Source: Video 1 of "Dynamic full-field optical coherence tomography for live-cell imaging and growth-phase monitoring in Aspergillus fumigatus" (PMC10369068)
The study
The authors image the mould A. fumigatus (strain ATCC 204305) growing in agar with dynamic full-field optical coherence tomography, a label-free interference microscopy, to see what it shows of structure and internal movement at different growth stages and under antifungal drugs.

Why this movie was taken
It follows conidial heads without drug, on Sabouraud dextrose agar after 24 h at 30°C, then imaged at room temperature. No dye is used. Colour codes the frequency of signal fluctuation at each pixel: blue for slow movements, green for intermediate, red for fast; brightness reflects the strength of the dynamic signal. Single panel, apparently a projection through depth (the paper's whole-volume projections are 50 µm deep; not stated for this file). White arrows appear to mark the vesicles of two conidial heads; filaments around them are hyphae and conidiophores. Printed clock 00:00 to 05:40, read as h:min, about 20 min between distinct images. Scale bar 25 µm.

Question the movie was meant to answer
What does the dynamic signal look like in the different parts of the fungus over several hours, and does it change anywhere?

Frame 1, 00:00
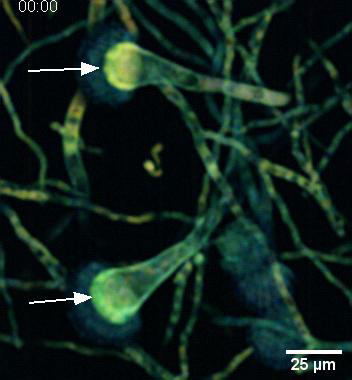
This field holds the asexual reproductive structures of *A. fumigatus* among the hyphae that feed them. A conidiophore stalk swells into a flask-shaped vesicle. In this species, phialides packed over the vesicle's upper part bud off chains of conidia, so cytoplasm, nuclei and wall material must be delivered up the stalk. Without dye, contrast comes from moving scatterers, probably mitochondria, secretory vesicles and other organelles. The signal therefore reports intracellular motion, not growth or spore output directly, and the movie asks whether that motion holds or shifts over hours without drug.

At the start, both marked vesicles are internally active. The signal is strongest across their domes, at intermediate frequencies in the lower head and with a larger fast component in the upper one, while the adjoining necks are dimmer. This fits organelle-rich cytoplasm gathered beneath the phialides. The surrounding halo fluctuates weakly and slowly, and is probably the phialide and conidial layer, where spores have little internal movement. Similar dim patches nearby may be other heads. Hyphae are active but uneven, with brighter, faster segments interrupted by dark gaps that could be vacuoles. One frame cannot show whether the two heads differ in age, physiological state or merely depth.

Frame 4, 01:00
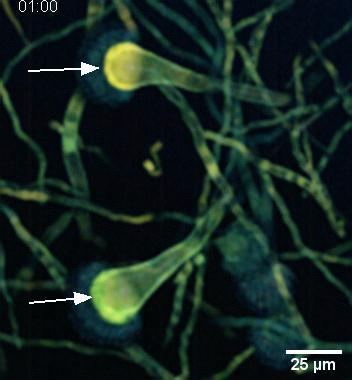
Over this hour both heads speed up internally without visibly growing. The upper vesicle stays ahead and gains most along its apical rim; the lower shifts toward faster fluctuations by a similar amount overall, but from a slower start. The vesicle outlines and the dim spore halos hardly change, so the shift lies in the cytoplasm beneath the phialides, probably from more vigorous organelle traffic or more organelles gathering there.

The upper head's stalk does the opposite beyond its neck. That segment starts with strong, broad-frequency motion and dark vacuole-like gaps, then fades steadily to a faint outline while the neck beside the vesicle gains signal. Cytoplasm may be drawn toward the head, leaving a vacuolated stalk, or motility may be failing locally; the frames show no material crossing. A thick filament between the heads also loses its fast component in the stretch nearest the upper head, while its opposite end emerges from near darkness, so activity is being redistributed rather than rising everywhere. Some hyphae become clearer, so a small depth shift may contribute, but it would not readily explain faster motion in both domes.

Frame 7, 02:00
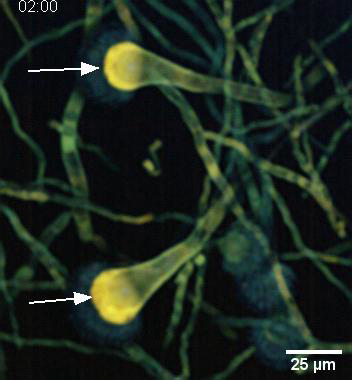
The lower head now catches up: its vesicle cytoplasm moves from intermediate to faster fluctuations more quickly than in the first hour, ending fastest along the apical dome beneath the phialides. The upper vesicle strengthens more slowly, so the heads now look alike. Their initial difference therefore probably reflected timing or physiological state more than depth. Both necks stay dimmer than the vesicles and the outlines hold, which suggests changed organelle traffic or packing rather than vesicle enlargement. Smaller, freer-moving scatterers could also raise the frequency, so faster motion need not mean more spore production.

The middle of the upper stalk recovers a diffuse, faster signal that is continuous with the neck, while its far part stays faint and its end is still at its dimmest. Motility is therefore returning first near the head, which weakens the idea of lasting failure or one-way emptying in the middle but not yet at the far end. The thick filament between the heads gains faster motion along its lower stretch, which was dark at the start, as the stretch near the upper head goes on fading. A slight field-wide colour drift contributes to these faint structures, but it is far too small to explain the change in the lower vesicle.

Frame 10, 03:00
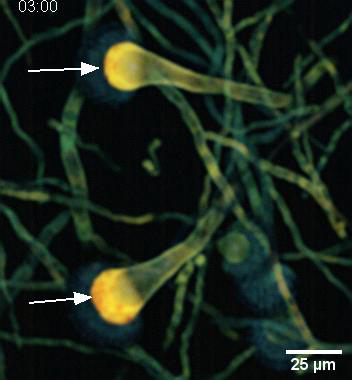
Both heads continue toward faster internal motion, and the lower one now leads: its fastest fluctuations appear along the apical dome by 02:20 and then spread as fine patches through the vesicle. The upper dome follows more gradually, also from its apex. These patches lie where phialides attach, so they may be organelle clusters serving phialide bases, though individual phialides are not resolved.

The lower vesicle also separates more sharply from its neck. Its active cytoplasm now ends at a distinct oblique edge, beyond which the neck has a dark core and brighter margins. A large vacuole pressing cytoplasm against the wall would explain this, without requiring a septum. The upper stalk instead gains diffuse fast signal along its length, further weakening the idea that a filling head must empty its stalk.

A neighbouring dim patch resolves into a rounded vesicle within its slow halo, supporting its identity as another head, although a focus shift could contribute. Most hyphae change little, so the acceleration remains concentrated in the heads.

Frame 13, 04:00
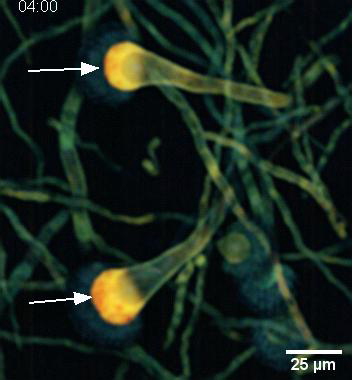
The heads are now settling into an apex-to-base pattern rather than speeding up throughout. In the upper vesicle the apical cap continues to shift toward the fastest fluctuations while the base holds its level, giving it the polarity the lower vesicle already had. The lower head changes less, keeping its fast apical patches and its sharp oblique edge. In *A. fumigatus*, phialides cover roughly the upper part of the vesicle, so this cap probably marks organelle-rich cytoplasm serving their bases, though spore formation itself is not visible.

The quiet zone in the lower neck lengthens down the stalk, its boundary moving from within about 10 µm of the vesicle edge to about 30 µm over the hour. Bright margins and faint strands persist inside it, as a vacuole growing away from the head with thin cytoplasm around or across it would show. Just beyond, a formerly dark stretch gains fast motion, so the active cytoplasm now lies farther from the head. Displacement by the vacuole would explain this, although local gain and loss of motility could look the same. The upper stalk becomes most active toward its far end just as its neck begins to dim. Spore halos remain slow and most hyphae steady, arguing against a field-wide drift as the main cause.

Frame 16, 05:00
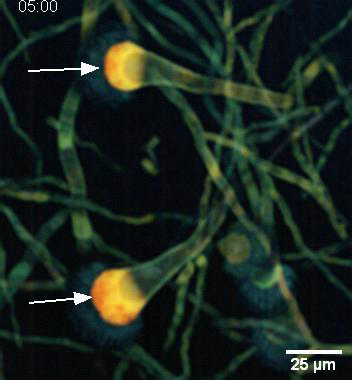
The upper head now divides its activity as the lower one did earlier: its vesicle stays fast, fastest at the apex, while the neck loses signal and a distinct edge forms between them. The loss progresses over the hour and extends into the middle of the stalk, leaving a dim core between brighter margins. The far half stays active until the last step, when its extreme end begins to fade. An enlarging vacuole that confines cytoplasm to the wall would explain the dim core, though reduced motility could too. The recovery of the neck and middle was therefore temporary, and the lower stalk's recent fast signal also weakens.

Both domes stay active as their stalks quieten, so vesicle motion does not depend closely on stalk motion at the same moment. Local energy and organelles probably sustain it, but supply through thin peripheral cytoplasm remains possible.

The rounded neighbouring vesicle becomes slightly faster, and a crescent already faintly visible within another slow halo brightens, probably part of another vesicle's cytoplasm, though a focus shift could expose it. Short stretches of several thick filaments also gain fast motion, so the stalks' fading is not a general decline. The marked heads' spore halos remain slow.

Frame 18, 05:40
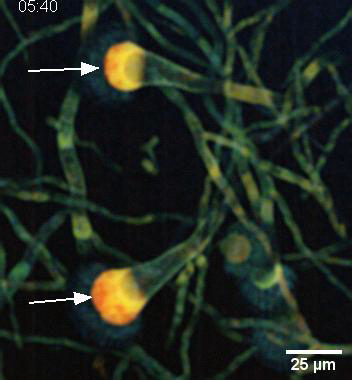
The upper stalk's activity is concentrating into a discrete block, while both vesicles hold the fast, apex-weighted state they had reached. The middle of the stalk darkens further, and the far end, which had only begun to fade, loses most of its motion over two successive steps. Between them a segment roughly 25 µm long becomes brighter as its ends sharpen, its fast signal rising by about half. That gain is more than a bright remnant left between fading neighbours would show: expanding vacuoles on either side, gathering organelles into a plug, would explain it, as would renewed motility there. A septum is possible at its ends, but *Aspergillus* stalks are usually undivided. A depth shift could hide the far end, though it would not readily explain the darkening mid-stalk.

Two thick filaments above the neighbouring heads, and others beyond them, also strengthen sharply bounded active segments, so this compartment-like redistribution is not unique to the marked stalk. The domes' persistence strengthens the case for locally sustained motion. Over the movie, then, activity rises and polarises in the heads, shifts back and forth in the stalks, and stays slow in the spore halos. Whether this accompanies maturation or spore production remains unseen.

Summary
A conidial head is a swollen vesicle fed by a stalk. Known biology places phialides over its upper part, budding off conidia. Dynamic signal here reports moving scatterers, probably organelles, not growth or spore output. At 00:00 both vesicles were active mainly at intermediate frequencies, with more fast motion in the upper head. Both accelerated from the first hour; the upper stayed ahead at 01:00, the lower caught up by 02:00 and led by 03:00. By 04:00 both were clearly fastest at the apex, where phialides would attach, while vesicle outlines barely changed. The stalks behaved differently. The upper stalk's far part faded by 01:00; signal returned to its middle by 02:00 and along its length by 04:00. The neck and middle then fell quiet by 05:00, and by 05:40 the far end had too, while a segment between them brightened into a bounded block. The lower neck became dim behind a sharp edge by 03:00, and this quiet zone lengthened down the stalk by 04:00, with only temporary fast motion beyond it. Enlarging vacuoles that displace cytoplasm probably explain these patterns. The surrounding spore layers stayed slow. Most hyphae changed little from hour to hour, but several thick filaments changed strongly.

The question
The movie answers the question partly. It clearly shows different dynamics by compartment: strong, accelerating motion in the vesicles (00:00, 02:00, 03:00), patchy and reversible motion in the stalks, uneven and slowly changing motion in most hyphae, and weak, slow fluctuation in the probable spore halos. Signal does change, most consistently in the two vesicles, which polarise toward the apex by 05:00 and hold that state at 05:40. The cause remains open. Organelle speed, crowding and size all affect the signal, focus can shift, and two marked heads without a control for cooling or illumination cannot separate maturation from stress. New spores are not resolved.

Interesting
1. Both vesicles become sharply separated from their necks, the lower by 03:00 and the upper by 05:00, and the lower quiet zone extends roughly 20 µm farther along its stalk between 03:00 and 04:00. A vacuole probably confines neck cytoplasm to the wall; vacuole contents give no dynamic signal in *Aspergillus* with a related label-free method [PMC11595662]. A septum or local loss of motility is less likely. Confidence is moderate. Vacuole-membrane and wall dyes, imaged alongside the dynamic signal, would distinguish these.

2. Bounded active blocks develop in several thick filaments from about 05:00 and in the upper stalk by 05:40, where the block brightens as its surroundings dim. Ageing stalks may gather organelles between vacuoles, which fill nearly the whole of old basal cells in *A. oryzae* [PMC3004950]; plugged septa may isolate compartments in the filaments, since Woronin bodies can plug septal pores [PMC5519613]. The pattern is clear, but confidence in its cause is low. Labelled mitochondria and septal markers, with photobleaching across the block edges, would test both.

3. The heads accelerate over overlapping periods without enlarging, and a neighbouring vesicle also speeds up modestly. This may be a developmental step supporting phialides, or a response to cooling from 30°C or to imaging. Confidence in the acceleration and in the lower head's catching up is high, in their meaning low. Imaging at 30°C with varied light doses, while counting new conidia and tracking labelled organelles, could separate these explanations.

